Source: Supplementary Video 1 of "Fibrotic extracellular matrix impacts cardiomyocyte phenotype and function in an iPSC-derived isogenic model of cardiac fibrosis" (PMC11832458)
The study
The authors differentiate human induced pluripotent stem cells (iPSCs) into cardiac fibroblasts, let these deposit extracellular matrix under control (with bFGF) or pro-fibrotic (without bFGF) conditions, and remove the cells. They then culture cardiomyocytes made from the same iPSC line on the remaining matrix to study how it affects them.

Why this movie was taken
It is part of the first check of cardiomyocytes on these matrices. At day 20 of differentiation, cardiomyocyte cultures were enzymatically dissociated and re-plated on control or pro-fibrotic matrix; the text describes brightfield inspection two days after seeding. Single panel, brightfield, no fluorescent marker. Two videos are cited together for the two matrices; this is probably the control matrix, from the order in the text, but neither the caption nor the frames say so. The line is probably DF 19-9-7 T. Frame interval and playback speed are not stated, and no clock is printed. Scale bar 200 µm. No structure in the frames is labelled.

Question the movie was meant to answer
After re-plating on the matrix, are the cells attached, and is there any contractile activity?

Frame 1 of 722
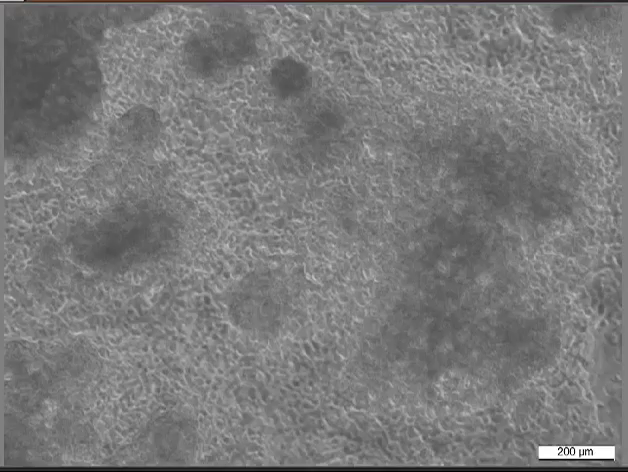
The iPSC-derived cardiomyocytes, dissociated at day 20 and re-plated on matrix left by removed cardiac fibroblasts, have settled into a nearly continuous, crowded layer. Cells pack edge to edge as a fine cobbled texture over most of the field, and dense mounds roughly 100 to several hundred µm wide interrupt it, probably clumps that survived dissociation or cells that pulled together after seeding, thick enough to block transmitted light. At one margin the layer stops at a smoother, cell-poor strip, probably exposed matrix. This spread, cohesive arrangement suggests attachment, although a single frame cannot prove it; a layer that holds its place while under tension would.

In cardiomyocytes generally, an action potential opens L-type calcium channels, calcium triggers further release from the sarcoplasmic reticulum, and myosin pulls on actin in the sarcomeres. Immature iPSC-derived cells often fire spontaneously, and gap junctions spread the excitation. Integrins anchor the contractile apparatus to matrix, and enzymatic dissociation cuts many of these contacts and cell junctions, so beating after re-plating requires both to be rebuilt.

Without a calcium or voltage reporter, contraction can be read only as tissue displacement. This frame cannot tell relaxed from contracted, so it serves as the reference for later ones.

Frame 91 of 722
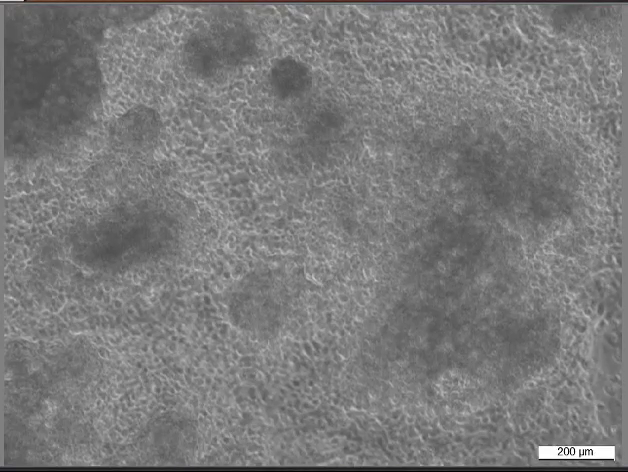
The cardiomyocyte layer rests for almost all of this interval and may begin to shorten at its very end. Until about frame 86 the mounds, the cells between them and the cells beside the cell-poor strip hold their positions. From about frame 87 to 91 the cells around the broad mound shift roughly 1 µm toward it from several sides. That is little more than a slight softening to the eye, but it has a shared inward direction, which video compression alone would not readily give.

A long rest followed by a small inward pull is what the foot of a spontaneous contraction would look like, as the first cells raise calcium and engage their sarcomeres. It could still be a minor disturbance, because no full shortening or release has been seen yet.

The layer holds its place through the rest, which fits attachment, but a settled, unloaded layer would look the same, so the test under tension is only now beginning. A rest this long, without a stated frame interval, cannot be converted into a rate.

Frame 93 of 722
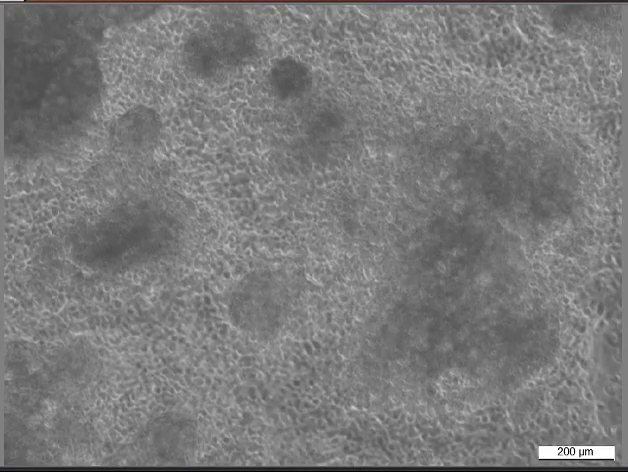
The cardiomyocytes are contracting: between frames 91 and 93 the layer around the broad mound is pulled toward it from several sides at once. Cells in the layer on the mound's inner side move a further 3 to 4 µm toward it. The bright patch at its base and the flank cells facing the cell-poor strip follow by about 2 µm, while the ring-shaped cell in the mound's core hardly moves.

Movement converging on a still centre is what active shortening produces, because inward pulls balance there and cells at the edge travel farthest. A compression refresh sharpens or softens detail without giving it a common direction. In cardiomyocytes generally, calcium entry and release from the sarcoplasmic reticulum switch on cross-bridges in most cells within milliseconds, which would explain a pull that grows this abruptly over such a wide area.

The shortening also begins to load the contacts that hold the layer. Whether these cells regain their places afterward will show if the load is carried elastically, without slippage or tearing.

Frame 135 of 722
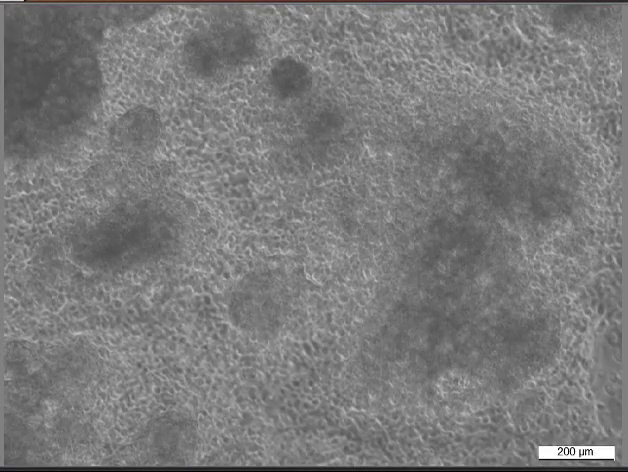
The cardiomyocytes complete a beat early in this interval and then relax. Shortening peaks near frame 95, when cells around the broad mound sit 3 to 5 µm closer to it than at rest, and most of that displacement is gone by about frames 99 to 101. A remainder of about 1 µm fades more slowly, which could be viscoelastic recovery of the matrix and layer, although delayed redrawing of the video contributes.

The contraction is not confined to one clump. The layer on the far side of the field also shifts by about 2 µm toward mounds there, peaking at the same sampled frame. Nearly simultaneous pulls at several sites suggest that excitation spreads through coupled cells. Near-simultaneous motion in spontaneously beating monolayers likewise follows propagated excitation, with contraction starting at several sites (PMC7511828).

Relaxation generally follows as SERCA and the sodium-calcium exchanger clear calcium. Because the cells return to their earlier places without the layer peeling or slipping, this is direct support for attachment under load. The tissue then rests through frame 135.

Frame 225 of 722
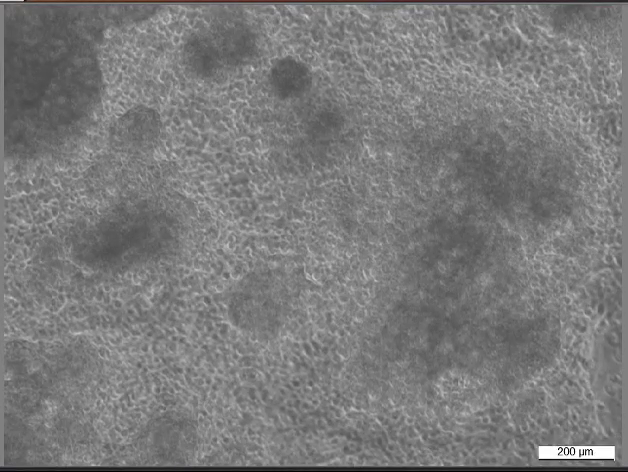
The cardiomyocyte layer stays at rest through this longer stretch, with no further beat. The cells around the broad mound, the other mounds and the margin keep their positions to within about half a micrometre. What remains is a slow fading of the small inward offset left after the contraction near frame 93, together with slight changes in sharpness.

Because the layer has already contracted, this quiet is probably diastole and not a failure to contract. Calcium is presumably low and pacemaker-like cells are drifting toward threshold. The rest already lasts far longer than the roughly ten frames taken by the contraction and most of its recovery, so the cells spend most of each cycle relaxed, as slow spontaneous firing would give. Without a frame interval, its length in seconds is unknown.

The layer returns to and holds one resting layout with no retraction from the margin and no drifting mounds. After a visible contraction, that is better evidence of attachment than stillness alone.

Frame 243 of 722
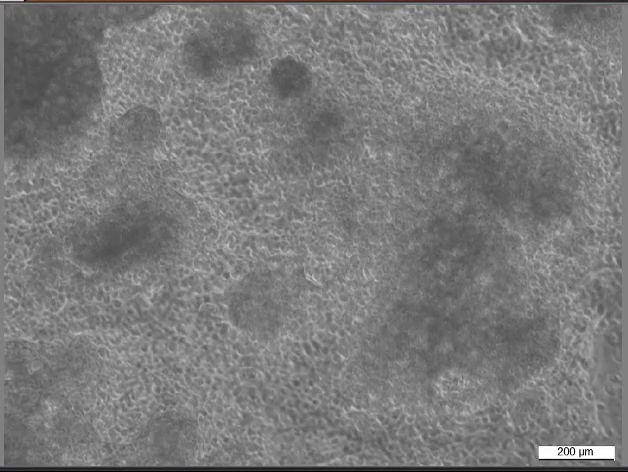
The cardiomyocytes rest until about frame 241 and then begin a second contraction in the last frame or two of this interval. Through most of it the ring-shaped cell, the pale spots, the bright patch and the cells along the cell-poor strip do not move measurably. At frame 243 the patch, the flank cells and the layer on the broad mound's inner side have each shifted about 1.5 to 2 µm toward the mound.

The shift has the same converging direction as the contraction near frame 93, so it is very likely the rising phase of another beat. In cardiomyocytes generally, slow diastolic depolarisation ends abruptly when threshold is reached, and the resulting calcium rise engages sarcomeres across the coupled tissue. A change from no motion to a shared pull within two frames fits that sequence.

Release is not yet shown, so this onset adds only the start of a second test of attachment under load.

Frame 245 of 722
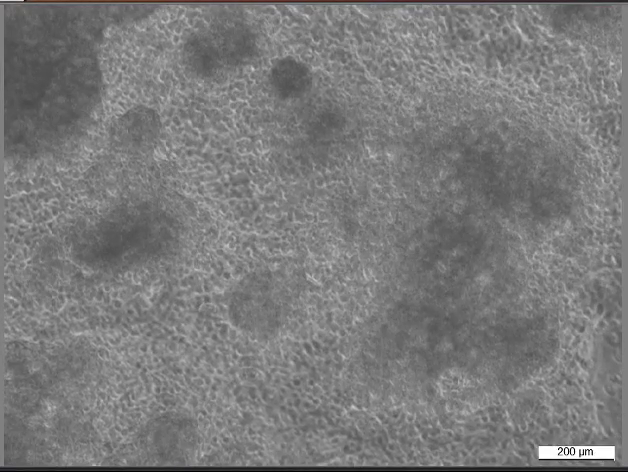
The cardiomyocytes are in the steep rising phase of their second visible beat. Between frames 243 and 245, cells around the broad mound move another 2.5 to 4 µm toward it, leaving them about 4 to 5 µm from rest. The bright patch is drawn up into the mound's base, and the flank facing the cell-poor strip moves inward with it.

The pull is widespread. Cells in the layer far from the broad mound are also displaced, by 1 to 2 µm, toward other mounds, so several thick regions shorten at about the same time. The core of the broad mound stays nearly still because pulls from opposite sides meet there, not because it is inactive.

Such speed and coordination suit near-synchronous excitation through gap junctions, with calcium release switching on cross-bridges in many cells. The thick mounds probably win the tug because more sarcomeres act together there, while the thinner layer is stretched toward them. The same places were pulled the same way near frame 93. Recoil is still to come in this beat.

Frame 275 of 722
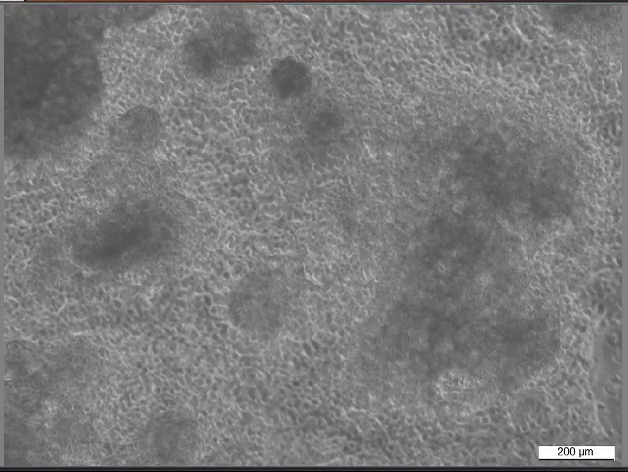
The cardiomyocytes complete a clear beat and relax. Shortening peaks near frame 247, with the bright patch and flank cells about 5 to 6 µm and the layer on the broad mound's inner side 7 to 8 µm closer to the mound. It falls to half by about frames 251 to 253 and leaves only 1 to 1.5 µm by frame 259. The cells are nearly still by frame 275.

The rise takes about four to six frames and the recovery about twice that, as expected when calcium is released quickly and cleared more slowly, though no calcium is measured here. The last traces may also include slow matrix recoil, partly mixed with delayed video redrawing.

More than half the field moves over 2 µm at the peak. Distant regions move less but share the beat, with the layer beyond the central disc shifting by about 2 µm toward its own mounds. The largest dark mound moves only about 1 µm and peaks and relaxes several frames late, perhaps because it is thick and stiff or is pulled passively.

Return of this whole pattern without tearing or slippage supports attachment under load.

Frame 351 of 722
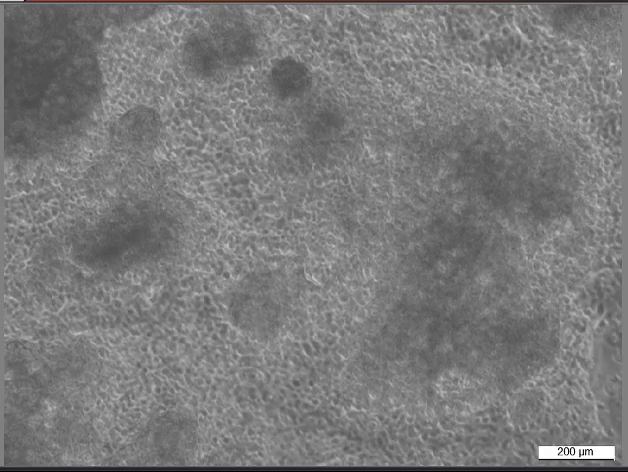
The cardiomyocytes rest from frame 275 to about 347 and then begin a third beat in the last few frames. During the rest the mounds and the layer hold their positions, apart from the last fraction of a micrometre of recovery. The abrupt gain in detail near frame 301 comes without displacement, so it is a video refresh and not a contraction.

At frames 349 to 351 the bright patch, the flank cells facing the cell-poor strip and the layer on the broad mound's inner side shift about 1.3 to 1.4 µm toward the mound. This is the same converging pull seen at the foot of the second beat, so it is very likely contraction starting, although release is not yet shown.

The quiet stretch since the second beat is shorter than the one before it, about 100 frames against about 145. Spontaneous firing is therefore recurring but not evenly spaced so far. The layer starts this beat from nearly the same resting layout as the last one, which supports a stable hold on the matrix and neighbours.

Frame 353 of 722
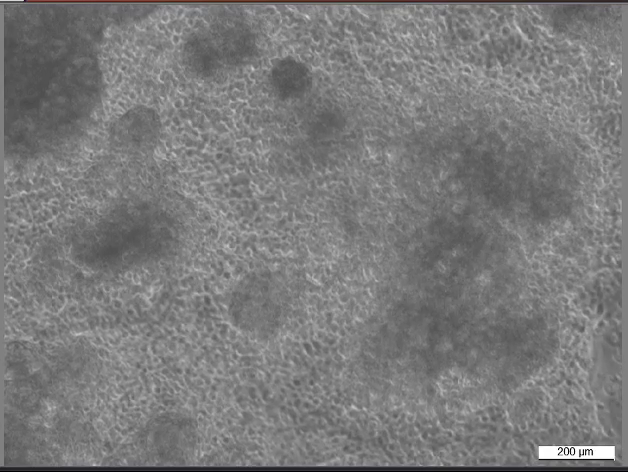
The cardiomyocytes shorten fast in the third beat. Between frames 351 and 353 the bright patch and the flank cells facing the cell-poor strip move about 3 µm farther toward the broad mound. The layer on the mound's inner side moves 4 to 5 µm, so these cells now sit 4 to 6 µm from rest. The ring-shaped cell in the core stays almost fixed, as it should where inward pulls meet.

The small shift already present at frame 351 was the foot of this contraction. A slow foot followed by an abrupt rise would suit excitation recruiting most of the coupled cells within a frame or two, with myosin then pulling against the attached sheet. Layer far from the broad mound is displaced by up to about 2 µm at the same moment, so the beat is wider than this clump.

The same places move in the same directions as in the earlier beats. That reproducibility points to a fixed pattern of coupling and anchorage, with the thick mounds acting as contraction centres. Release is not yet shown for this beat.

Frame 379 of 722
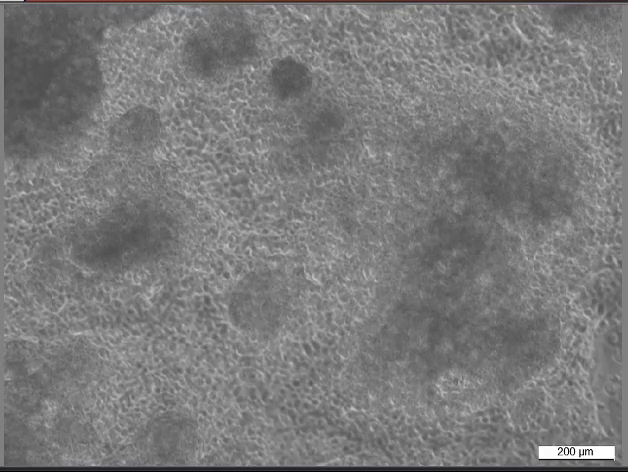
The cardiomyocytes reach full shortening near frames 355 to 357, then relax and rest. At the peak the bright patch sits about 5 µm into the mound's base, the flank cells nearly 6 µm and the inner layer about 7 µm toward the mound. All fall to half by about frames 360 to 361, and by frame 365 only about 1 µm remains, which fades through frame 379.

The peak is held for about two to four frames before release, so cross-bridges probably stay engaged until calcium has been cleared far enough. Recoil of the stretched layer and matrix then carries the cells outward.

The beat involves most of the field. Over half of it moves more than 2 µm, and the layer among distant mounds shifts by about 2 µm toward them. The largest dark mound moves only about 1 µm and peaks a few frames later, which may reflect delayed excitation or passive drag.

The displacement pattern nearly repeats the second beat in size and direction, and the cells again regain their layout. Repeated loading without retraction strengthens the case for attachment.

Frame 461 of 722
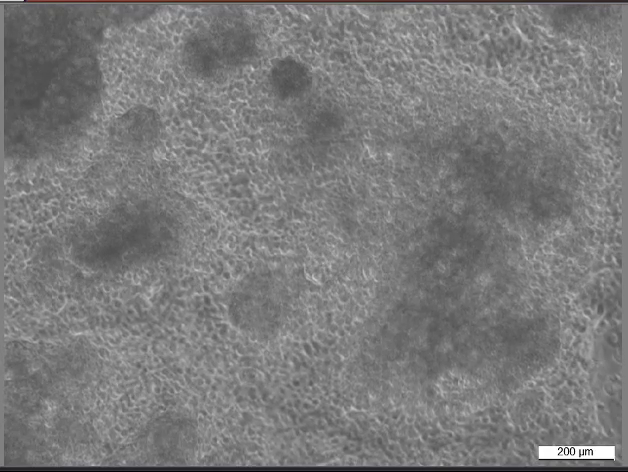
The cardiomyocytes rest for most of this interval and begin a fourth beat at its end. From frame 379 to 457 the bright patch, the ring-shaped cell and the flank cells hold their positions, with only a slow loss of the last fraction of a micrometre left from the third beat. At frames 459 to 461 the cells around the broad mound shift about 1 µm toward it, and the layer elsewhere starts to move as well.

The rest of about 100 frames is close to the one before the third beat, so firing has been fairly steady across the last two cycles. In immature cardiomyocytes, diastolic depolarisation by HCN current and calcium cycling can set such an interval, but nothing here measures either.

The tissue has now come back to the same resting layout after three contractions. No mound has drifted and the margin has not pulled back, which fits a layer that carries its contractile load elastically.

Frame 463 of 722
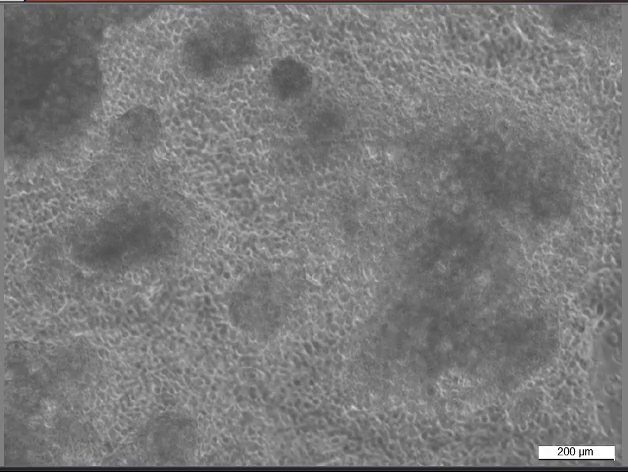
The cardiomyocytes are in the steep phase of the fourth beat. Between frames 461 and 463 the bright patch and the flank cells facing the cell-poor strip move about 3 µm toward the broad mound. The inner layer moves more than 4 µm, leaving these cells 4 to 6 µm from rest. Layer far from the mound is displaced by 1 to 2 µm in step, while the ring-shaped cell in the core stays within about 1 µm.

The whole pattern repeats earlier beats in place and direction, so excitation probably reaches the same contractile groups each time. Convergence on thick mounds fits many stacked cells pulling together on a thinner, attached sheet.

Steep onsets fall near frames 92, 244, 352 and 462, giving intervals of about 152, 108 and 110 frames. The last two are nearly equal, but the first is distinctly longer, so the rhythm is not strictly regular. Slow drift of one pacemaker, or competition between sites, could produce this. Release is still needed to complete this beat.

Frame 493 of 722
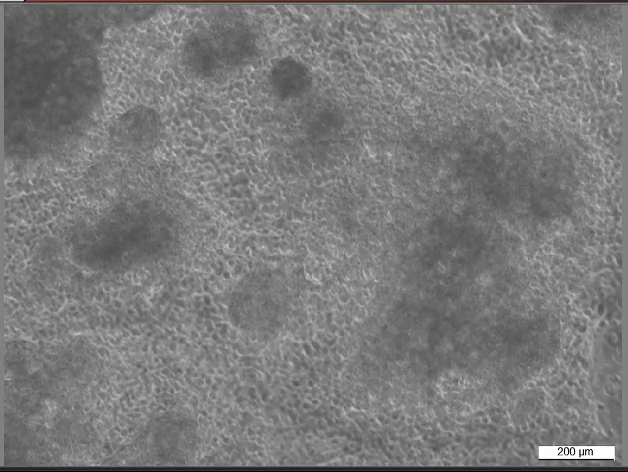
The cardiomyocytes finish the fourth beat and rest. Shortening is full at about frames 465 to 467, with the bright patch and flank cells about 5 µm and the inner layer about 7 µm toward the broad mound. It falls to half near frame 471, and by about frame 475 only 1 to 1.5 µm remains. Little moves afterward up to frame 493.

The rise takes about four to six frames and the recovery somewhat longer, again consistent with fast calcium release and slower clearance. Peak displacement matches the second and third beats within about a tenth, so contractile output is steady from beat to beat while the first beat was weaker, at about 70% of them.

Regions differ slightly in timing. The base of the broad mound releases first, the layer among distant mounds one to two frames later, and the largest dark mound later still. Propagation, local differences in calcium clearance or passive pulling by neighbours could each give this order.

The layer recovers its layout again without tearing, peeling or lasting retraction, which is good support for attachment under repeated load.

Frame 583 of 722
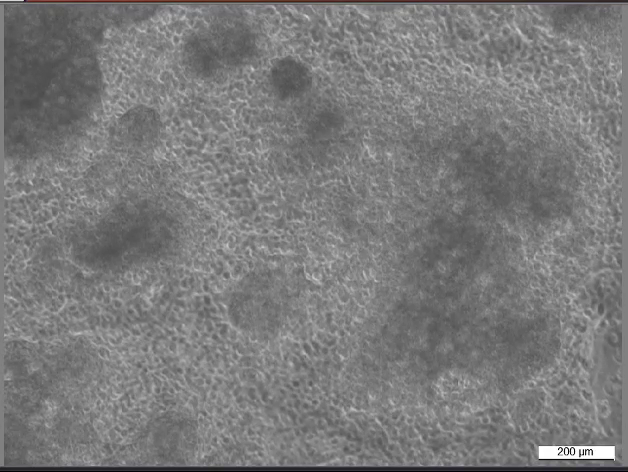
The cardiomyocytes rest throughout this interval, with no contraction. The bright patch, the ring-shaped cell, the flank cells and the distant layer keep their positions to within about half a micrometre, most of which is the final recovery from the fourth beat.

A beat would have been expected near frame 572 if the previous spacing of about 110 frames had continued, and none occurs. A contraction of several micrometres lasting ten or more frames would be plain here, so the interval has lengthened and was not simply missed. The pacemaker may have slowed, or it may have fired without capturing the surrounding tissue. Brightfield cannot separate these, because electrical activity that fails to produce shortening is invisible.

A rounded, ring-like body roughly 40 µm across becomes distinct at the lower margin from about frame 530 and then moves slowly outward over the cell-poor strip. It moves independently of the resting layer, so it is probably a loose cell, small clump or debris carried in the medium. The layer itself neither retracts nor peels.

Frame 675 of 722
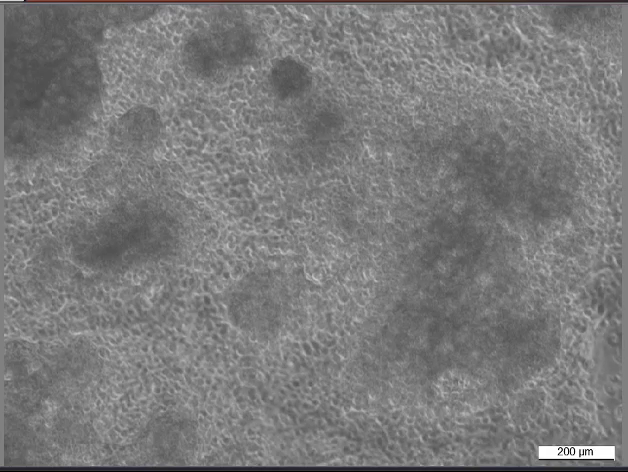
The cardiomyocytes remain at rest for the whole interval. The bright patch, the ring-shaped cell, the flank cells and the layer among the distant mounds move by only about a tenth of a micrometre. A sudden gain in detail near frame 601 has no displacement, so it is a video refresh and not a beat.

The pause since the fourth beat has now exceeded 200 frames, about twice the two preceding intervals. An isolated spontaneous pacemaker that slows, or one beat that fails to conduct or to trigger enough calcium release, would both give a pause like this. Its length near two cycles hints at a dropped beat, but a single pause is weak evidence, especially as the first interval was also uneven.

The rounded body near the lower margin keeps moving outward across the cell-poor strip, by about 35 to 40 µm, until the edge of the field cuts it off. That steady passage over a stationary layer marks it as loose material and not an attached, contracting cell. The layer still shows no retraction.

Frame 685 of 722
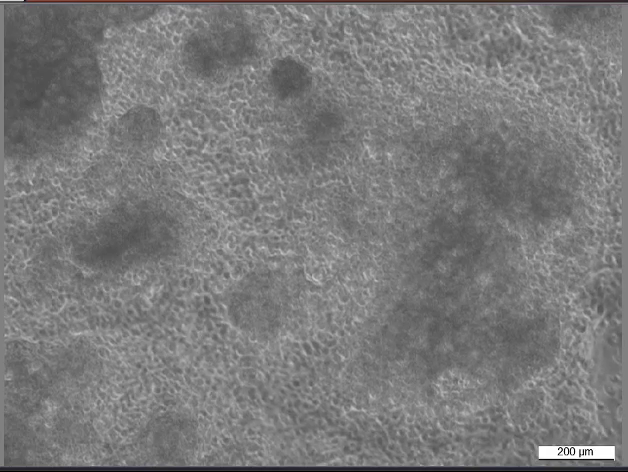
The cardiomyocytes end their long rest and begin a fifth beat. They hold still through frame 681, then by frame 683 the bright patch, the flank cells facing the cell-poor strip and the layer on the broad mound's inner side have moved nearly 1 µm toward the mound, and by frame 685 about 1.5 to 2 µm. The ring-shaped cell in the core moves less than 1 µm.

The converging direction matches the foot of the earlier beats, so this is very likely shortening as the first cells raise calcium and engage cross-bridges. The steep rise has not yet come.

This beat follows the fourth by about 220 frames, with no contraction between them. That is roughly twice the two intervals before it, as a dropped or blocked beat would produce, but slowing of the pacemaker is equally possible. The rhythm is clearly irregular overall. Nothing detached during the pause, and the layer starts this beat from its usual resting layout.

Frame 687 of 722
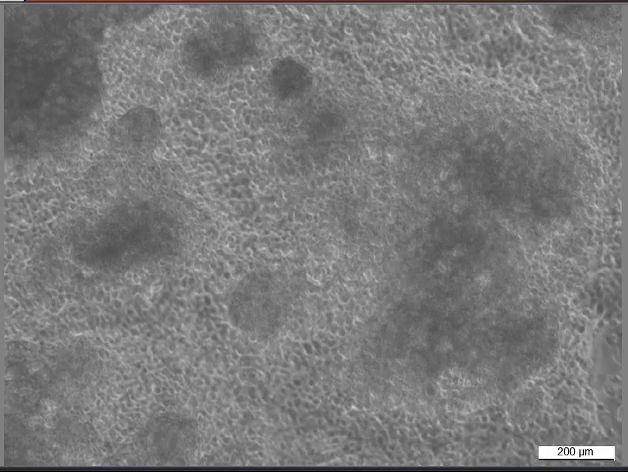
The cardiomyocytes shorten abruptly in the fifth beat. Between frames 685 and 687 the layer on the broad mound's inner side moves about 5 µm toward the mound, and the bright patch and the flank facing the cell-poor strip move about 3.5 µm. These cells now lie 5 to 7 µm from rest. The ring-shaped cell at the centre stays within 1 µm.

The pull comes from all flanks together, so the whole clump and its surroundings act as one contractile unit with a balanced, nearly still core. Layer far from it is displaced by 1 to 2 µm at the same time, which makes excitation through a coupled sheet more likely than twitching confined to one mound.

After the long pause the pull has the same direction and a similar size. Force generation was therefore not lost during the pause, and the interruption probably lay in pacemaking or conduction, though this is an inference. Recoil has still to be seen before this beat counts as a further test of attachment.

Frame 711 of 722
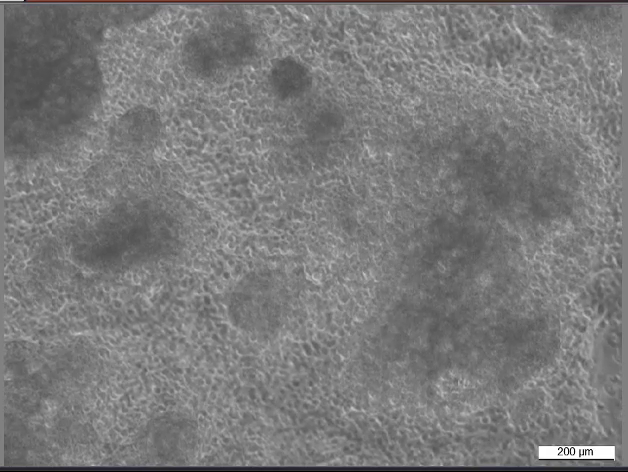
The cardiomyocytes reach full shortening near frames 687 to 689, then relax and return to rest. At the peak the bright patch and flank cells lie about 5 to 6 µm and the inner layer about 7 µm toward the broad mound, as in the three previous beats. The mound's base and inner flank are back to half by about frame 692 or 693, and only about 1 µm remains by frame 699. The residue fades slowly through frame 711.

The layer among the distant mounds relaxes two to three frames after the mound's base, and the largest dark mound about five frames after it. Slower calcium clearance, later excitation or passive stretching could explain the lag.

Nearly equal displacement after intervals of 108, 110 and about 224 frames suggests that contractile output depends little on the preceding pause, at least over this range. In mature myocardium a pause often strengthens the next beat through extra calcium loading of the sarcoplasmic reticulum; immature cells with smaller stores may show less of this, which is a guess here.

The layer regains its place once more without peeling or slipping.

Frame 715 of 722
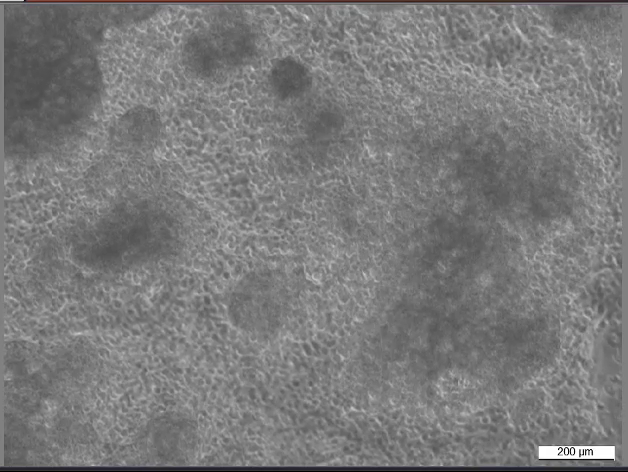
The cardiomyocytes stay at rest across these few frames. The ring-shaped cell, the bright patch at the mound's base, the flank cells and the distant layer move by no more than about a tenth of a micrometre.

The cells are probably in diastole, with calcium low and pacemaker-like cells drifting toward threshold. The next beat cannot be predicted, because the four intervals seen so far range from about 108 to 224 frames.

The layer has returned to within about 1 µm of where it began, after five contractions. Neither the mounds nor the margin has shifted lastingly, so the contacts that carry the load, whether to matrix or to neighbouring cells, have held through repeated beating.

